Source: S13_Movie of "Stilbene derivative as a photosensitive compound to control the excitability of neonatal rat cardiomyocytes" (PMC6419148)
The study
The authors grow confluent layers of heart muscle cells (ventricular cardiomyocytes) from newborn rats and test how c-TAB, a stilbene derivative with trans and cis forms, affects their electrical excitability, using optical mapping and patch clamp.

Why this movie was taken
It is one of movies S12 to S18, cited for a series in which cell layers were recorded with trans-c-TAB at different concentrations (5 to 30 µM) and two temperatures (given as 20 or 23 °C, and 37 °C). The file has no caption or label, so its concentration and temperature are not known, and it could be an untreated control. The cells are loaded with the calcium dye Fluo-4 (excited at 490 nm; brighter when calcium rises), shown in grey in a single low-magnification view. The methods give 50 frames per second; the file has 1000 frames. No clock or scale bar. Some cultures in the study were electrically paced; whether this one was is not stated.

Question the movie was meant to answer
Does excitation, seen as calcium signal, travel across the layer in this condition, and if so, from where, in which direction and how fast?

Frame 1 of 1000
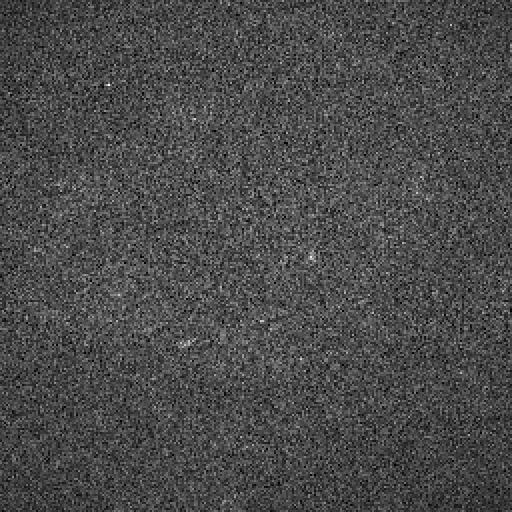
The layer is a sheet of newborn rat ventricular cardiomyocytes, which normally works as one electrical unit. When a cell fires, sodium channels open and depolarise it, L-type channels admit calcium, and that calcium triggers a larger release from the sarcoplasmic reticulum through ryanodine receptors. Current passing through gap junctions brings the neighbours to threshold, so excitation sweeps across the sheet as a wave, and Fluo-4 reports the calcium rise that follows it. SERCA and the sodium-calcium exchanger then clear the cytosol. The experiment asks whether that relay survives in this condition. In patch-clamp work on the same cell type, a related compound, azoTAB, reduced sodium and calcium currents in its trans form (PMC4807758), but the dose and temperature here are unknown, and the dish may be an untreated control.

The sheet is probably already excited in part. Fluo-4 is diffusely raised in a broad band of myocytes from the left side to the area below the central bright cell, while the cells around and to the right of that bright cell are nearer rest. The heavy grain of this first frame hides the edges of the band, and one frame cannot show whether it moves. The few small bright spots are probably overloaded or dying cells, or dye clumps, and do not indicate a pacemaker site.

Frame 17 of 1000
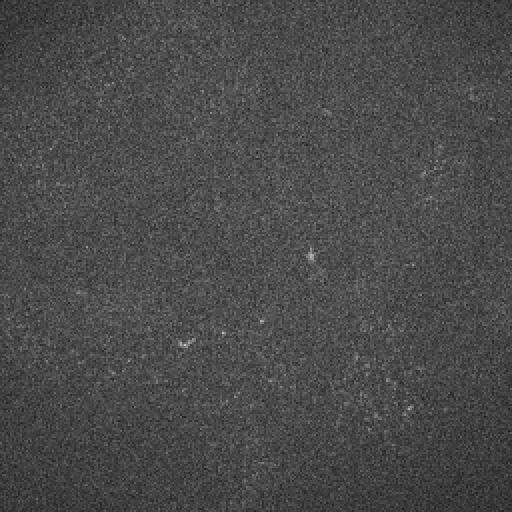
The layer is conducting: a continuous curved front of excitation is moving outward through the myocytes. Along the left side, a band of cells brightens in Fluo-4, peaks about half-way through this interval and begins to fade, while cells at the upper left and then at the lower right raise calcium later. Inside the curve, the cells around and above the central bright cell sink toward rest. A rise that passes in order from cell to cell, with recovering tissue behind it, fits gap-junction relay followed by calcium clearance by SERCA and the exchanger.

The front looks like scattered clusters because single cells differ in brightness and the signal is close to the noise, so it need not be broken. Unsynchronised calcium release in single cells would not make an ordered curve. The curve is open on its upper right side, so it is an arc with ends and does not form a closed ring. On the right, a separate short stretch of cells is also active. The fixed bright spots stay put, supporting their reading as non-pacing cells or debris.

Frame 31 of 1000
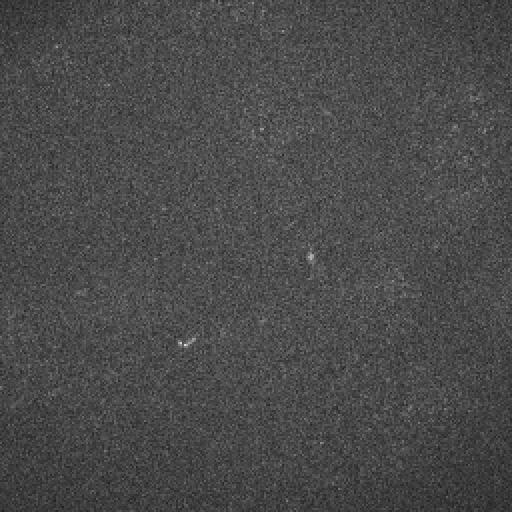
One end of the curved wave is now turning across the top of the sheet. After the left and upper-left myocytes fired, cells above the upper middle and then just to the right of it raise calcium, and by the end of the interval a faint active group stands in the upper middle, next to tissue that has cleared its calcium. That order carries excitation around the upper middle toward cells that have had time to recover, as re-entry would require. The rest of the wave runs outward: the lower-right cluster reaches its calcium peak and starts to decline, and the activity on the left and upper left lies farther out than before.

Toward the upper-right margin, another group of cells brightens strongly and extends outward as the cells behind it dim. A small pocket just right of the central cell also lights up alone, after the front has already passed the tissue around it, so it is probably invaded late. A full rotation has not yet been seen. Without scale or reliable timing, speed remains unknown.

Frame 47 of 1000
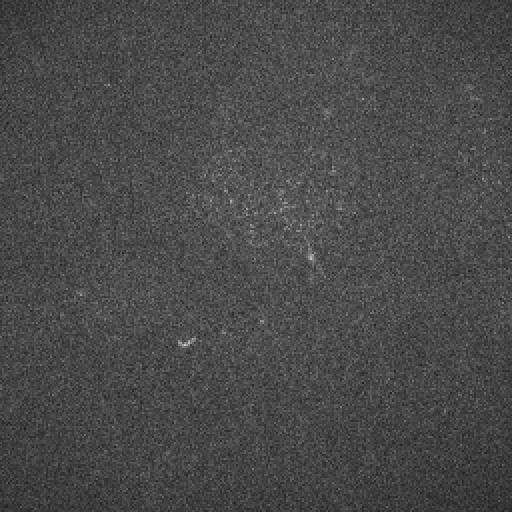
The myocytes now relay excitation down from the upper middle of the sheet. The faint group there recruits cells progressively toward the central bright cell and to the left, into tissue that was near rest, and Fluo-4 becomes bright along the leading cells. This segment follows on from the arm that turned across the top: in order, the left side, the upper left, the top, the cells right of the upper middle and now those below it have fired. Excitation has therefore gone most of the way round one region, clockwise, which favours a re-entrant circuit over a focus. The ordered shift with recovery behind it also argues against independent calcium release.

The front looks grainy, probably because cells differ in dye loading or transient size, although patchy recruitment is possible. The right-margin group passes its peak while its activity moves down along the margin, so that tissue is out of phase with the wave in the centre.

A thin streak beside the central bright cell also brightens as the front arrives, so calling that spot non-pacing debris was too firm: it, or a cell touching it, may be excitable.

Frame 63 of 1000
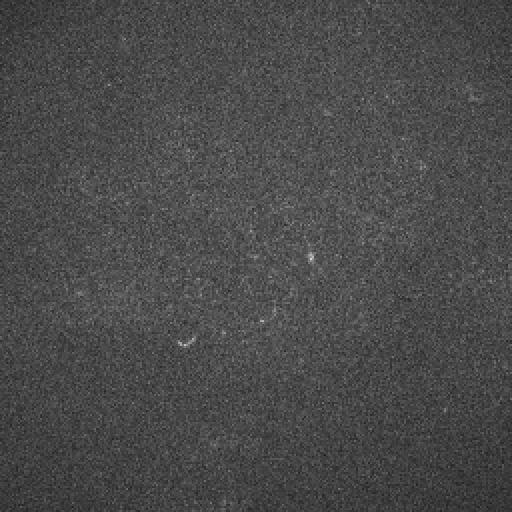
Excitation has now completed one clockwise turn around the upper middle of the sheet. From the upper middle it spreads past the central bright cell, then left, right and downward, where a short curved line of cells lights up between the central cell and the bright curved body. The front is a crescent: its left limb ends beside the upper middle, and the tissue just above stays quiet while this wave spreads the other way. A focus would recruit resting neighbours on every side, so a rotating wave with its tip near the upper middle fits better. The arrangement is again close to that at the start, about 62 file frames earlier.

In other work, calcium mapping of newborn rat cardiomyocytes grown on glass has also shown spontaneous re-entry (PMC4452796). What started this circuit is not shown.

On the right margin, the earlier separate activity has travelled farther down as a late, independent-looking wave. The leading edge becomes fainter and more diffuse as it expands; smaller transients or uneven dye signal could explain that, so it does not establish block. The streak beside the central cell dims again, supporting a real transient there.

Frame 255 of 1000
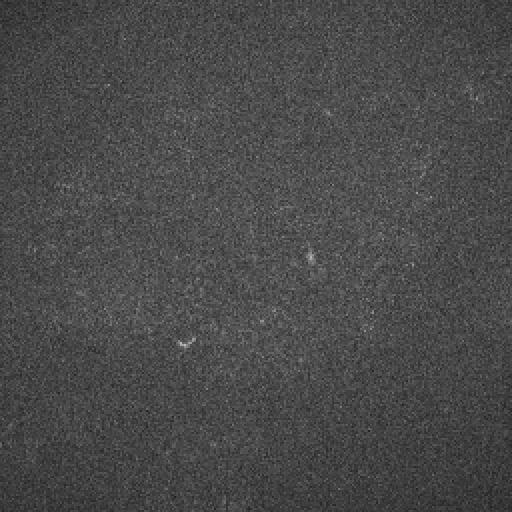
The layer is held in stable re-entry: for about three more turns, excitation circles clockwise around a small core in the upper middle of the sheet. In each turn it sweeps down past the central bright cell, opens outward to the left and right, and reaches the lower right late. Its left limb meanwhile climbs to the upper left, crosses the top, and comes down right of the core to start the next turn. Myocytes to the left, right and below are now raising calcium together around recovered tissue, and the band is open at the upper right, as in a spiral. The core itself gives weak, irregular transients, which fits the tip wandering over it.

The clusters of the first frames were parts of this one rotating wave. The mean turn takes about 62 file frames, but cells bordering the core fire at unequal intervals, while far cells are steadier, so the tip probably does not follow the same path each time.

The right margin does not follow every turn: after its first beat it fires only once more, moving down the margin. This could be partial conduction block or a separate source beyond the view. The inner sheet shows no failure, which fits a control or a tolerated dose equally well.

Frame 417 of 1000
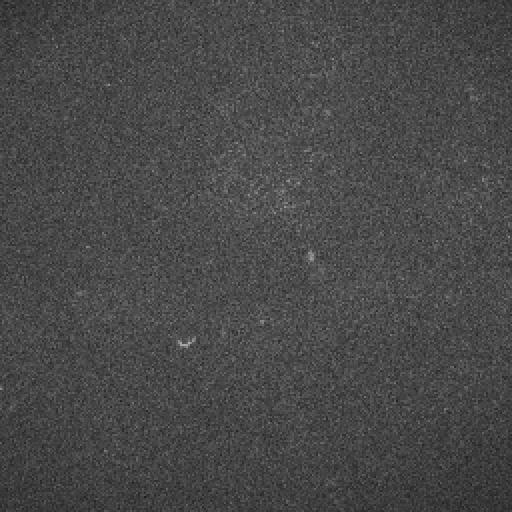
The spiral keeps turning with the same direction and route, so sodium-channel recovery, calcium release and coupling still carry it around the core. The mean turn remains about 62 file frames, roughly 0.6 s if each image is shown twice at 50 frames per second, but the timing is uncertain. Near the core the turns alternate: the upper-middle myocytes fire after about 58 and then 66 file frames, while cells on the left side of the core do the reverse and distant cells stay near 62. A tip whose path shifts on every second turn would do this; alternating conduction speed in part-recovered tissue is another possibility.

The wave passes down to the cells around the central bright cell, opens to the left and right, and reaches the lower right late. The first faint signal of the new turn lies slightly higher than the upper-middle cluster, because the wave comes in from above, along the right side of the core.

The right margin fires only twice here, about 120 file frames apart, and each wave enters from the upper right and moves down the margin. The tissue just inside it follows every turn, so the change between full and roughly half rate is abrupt, as at a region of conduction block.

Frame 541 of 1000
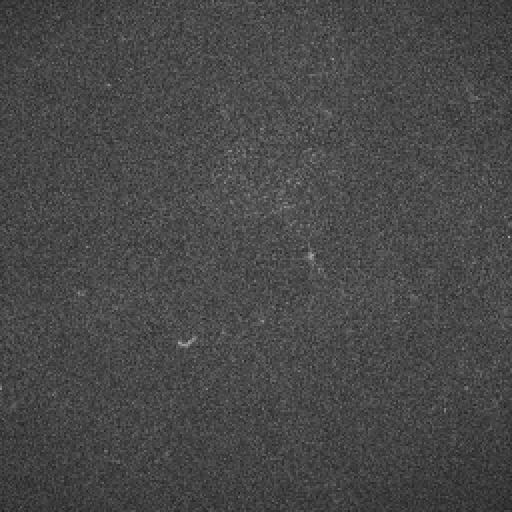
The spiral completes two further turns, again averaging about 62 file frames, and the upper-middle cells are once more raising calcium. Cells left of the core fire after those around the central bright cell, then the upper-left cells and those above the core, then cells right of the core, and about 12 file frames later the upper-middle cells fire again. The late upper arm is therefore the return limb of the circuit. The calcium rise is weak along the top but continuous, so refractory tissue behind the tip recovers just in time for the wave to come round.

Excitation also opens to both sides and reaches the lower-right tissue late, with no dropped beat in this main part of the sheet. The unequal timing beside the core persists, at about 56 and then 66 file frames for the upper-middle cells, and it is much smaller in distant tissue.

The right margin fires once for these two turns, from the upper right downward. Its beat falls earlier relative to the turn than it did before, so it is not strictly locked to every second turn. A longer, variable path around the edge could feed it, or an independent source outside the view.

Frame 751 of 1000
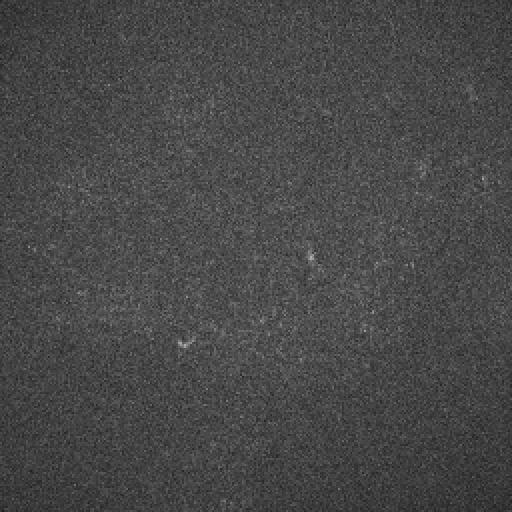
The rotating wave persists for more than three further turns with no loss of capture in the main sheet, and the myocytes again form a broad curved band around recovered cells in the centre. The circuit is the same: up the left of the core, across the top, down its right side, then past the central bright cell. Sodium-channel recovery, calcium release and coupling therefore show no progressive loss, which is what a stable dose or a control would give. The alternation beside the core is at its clearest here, with upper-middle cells firing after about 58, 70 and then 54 file frames, so the tip's path still differs between successive turns.

At the right margin, two beats pass down from the upper right while the main sheet makes three turns. They are little more than 100 file frames apart, shorter than two turns, so this region is not held at a fixed one-in-two ratio. Its timing slides relative to the spiral until it slips to a different turn, as variable conduction block or a separate slower source would allow. In places its front runs into the right limb of the spiral; wavefronts that meet normally extinguish each other against refractory cells, but no collision is resolved here.

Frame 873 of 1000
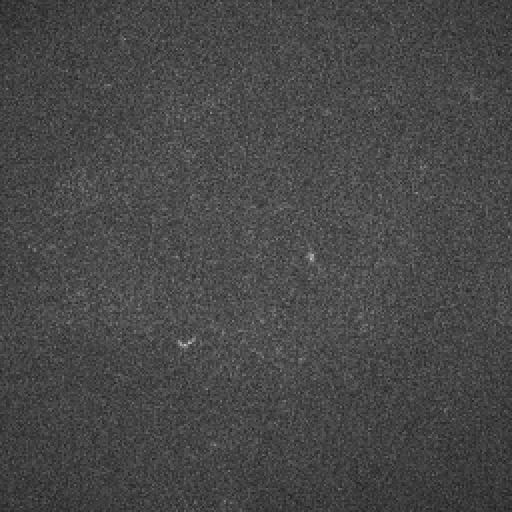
The spiral makes two more clockwise turns around the upper-middle core, and the sheet has returned to almost the same phase, with Fluo-4 raised to the left, right and below around recovered central cells. The wave comes down right of the core, recruits strongly to the central bright cell, then spreads to both sides while its left limb climbs to begin the return. Sodium-channel recovery, calcium release and gap-junction coupling therefore remain adequate, with no sign of the main sheet weakening toward block.

The patch right of the central cell is a late pocket of this wave. The cells above, left of and below it fire first, and the pocket follows roughly 15 to 25 file frames later, which is why it lights up alone when its surroundings are fading and the next wave is still on its way. Poor coupling or low excitability in that small group would delay it; the movie does not say which. It need not be a second source.

The right margin again fires once for two turns, with its activity starting at the upper right and descending.

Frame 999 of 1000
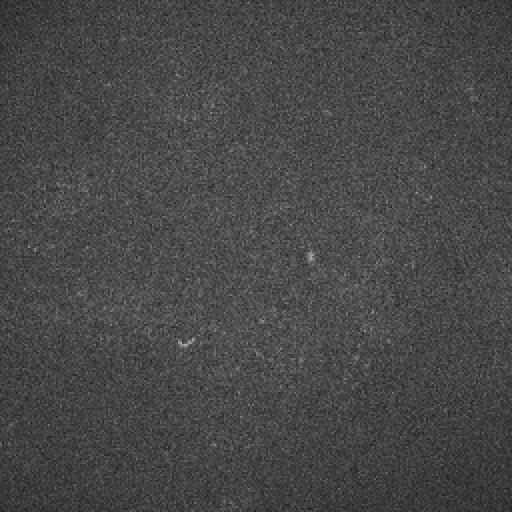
The layer ends the recording still in re-entry. Two more turns of about 62 to 63 file frames return it to nearly the same phase, with myocytes to the left, right and below raising calcium around recovered central cells. Cells above and left of the core activate, signal crosses the top, passes down right of the core and on past the central bright cell, then opens outward and reaches the lower right late. The same small region has been circled for the whole record, about 16 turns, so the wave is stable, probably because the tip is loosely held by some local difference in the cells, although no obstacle is visible there. Cells bordering the core still alternate between shorter and longer intervals.

Calcium transients and timing in the main sheet show no cumulative failure, though the condition remains unidentified. The right margin gives one more beat, travelling down from the upper right, and so ends with roughly half as many as the rest of the sheet. The pocket right of the central cell again fires after the tissue around it. Without scale or reliable timing, conduction velocity cannot be given in physical units.

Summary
The layer works as an electrically coupled sheet of cardiomyocytes. In such sheets, gap-junction current brings resting neighbours to threshold, calcium entry triggers sarcoplasmic reticulum release, and SERCA and the sodium-calcium exchanger then lower calcium. Fluo-4 shows only the calcium part of this sequence.

Most of the sheet is driven by one re-entrant spiral, already present in the first frames. Excitation circles clockwise around a small core in the upper middle: down past the central bright cell, up the left side of the core, across the top, and down its right side into recovered tissue. About 16 turns follow one another, each averaging 62 file frames, and none is missed in the main sheet. If images are duplicated and were acquired at 50 per second, a turn takes about 0.6 s. Lower-right transients in the kymograph stay regular, with no progressive loss of brightness.

The right margin behaves differently. It fires only about nine times, mostly 100 to 120 file frames apart, with waves descending from the upper right. Excitability and coupling are therefore sufficient for sustained rotation, but not every part of the sheet follows it.

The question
Excitation does travel across most of the layer. It comes from a rotating wave, which needs no pacemaker or pacing to keep it going; how it began is not shown. It turns clockwise and runs outward from the upper middle to the left, right and below. Its apparent speed is roughly one hundredth of the field width per file frame, so successive fronts lie about two thirds of a field width apart. Physical speed needs a scale and reliable timing.

The condition is unknown, so no effect of c-TAB can be read from this movie alone. Companion movies S12, S14 and S15 appear to show the same layer. Mean intervals are about 57 file frames in S12, 62 here and 70 in S14, and S15 has only sporadic waves. That order would fit increasing suppression, but these files are also unlabelled.

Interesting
1. Cells beside the core alternate between intervals of about 54 to 60 and 64 to 70 file frames, opposite in phase on its lower and left sides, while distant cells stay near 62. The pattern is clear. A tip that shifts on every second turn is the likely cause, but alternating conduction in part-recovered tissue is possible. Voltage mapping at higher speed around the core could separate them.

2. The right margin fires at roughly half the rate of tissue just inside it, but not at an exact one-in-two ratio, since its timing slides relative to the spiral. The slower rate is clear; its cause is not. Variable conduction block and a separate source outside the view both fit. A wider field would show the path, and pacing beside the boundary would test for block.

3. A small pocket right of the central bright cell fires about 15 to 25 file frames after the cells around it. Poor coupling or low excitability could delay it. Confidence in the delay is moderate. Dye transfer between cells, connexin staining and local stimulation could distinguish these.

4. One small group in the lower right gives a much brighter transient than its neighbours, rising fast and fading slowly. Larger calcium stores, heavier dye loading or overlapping cells are possible. A ratiometric indicator, caffeine-evoked release and confocal imaging could distinguish them.

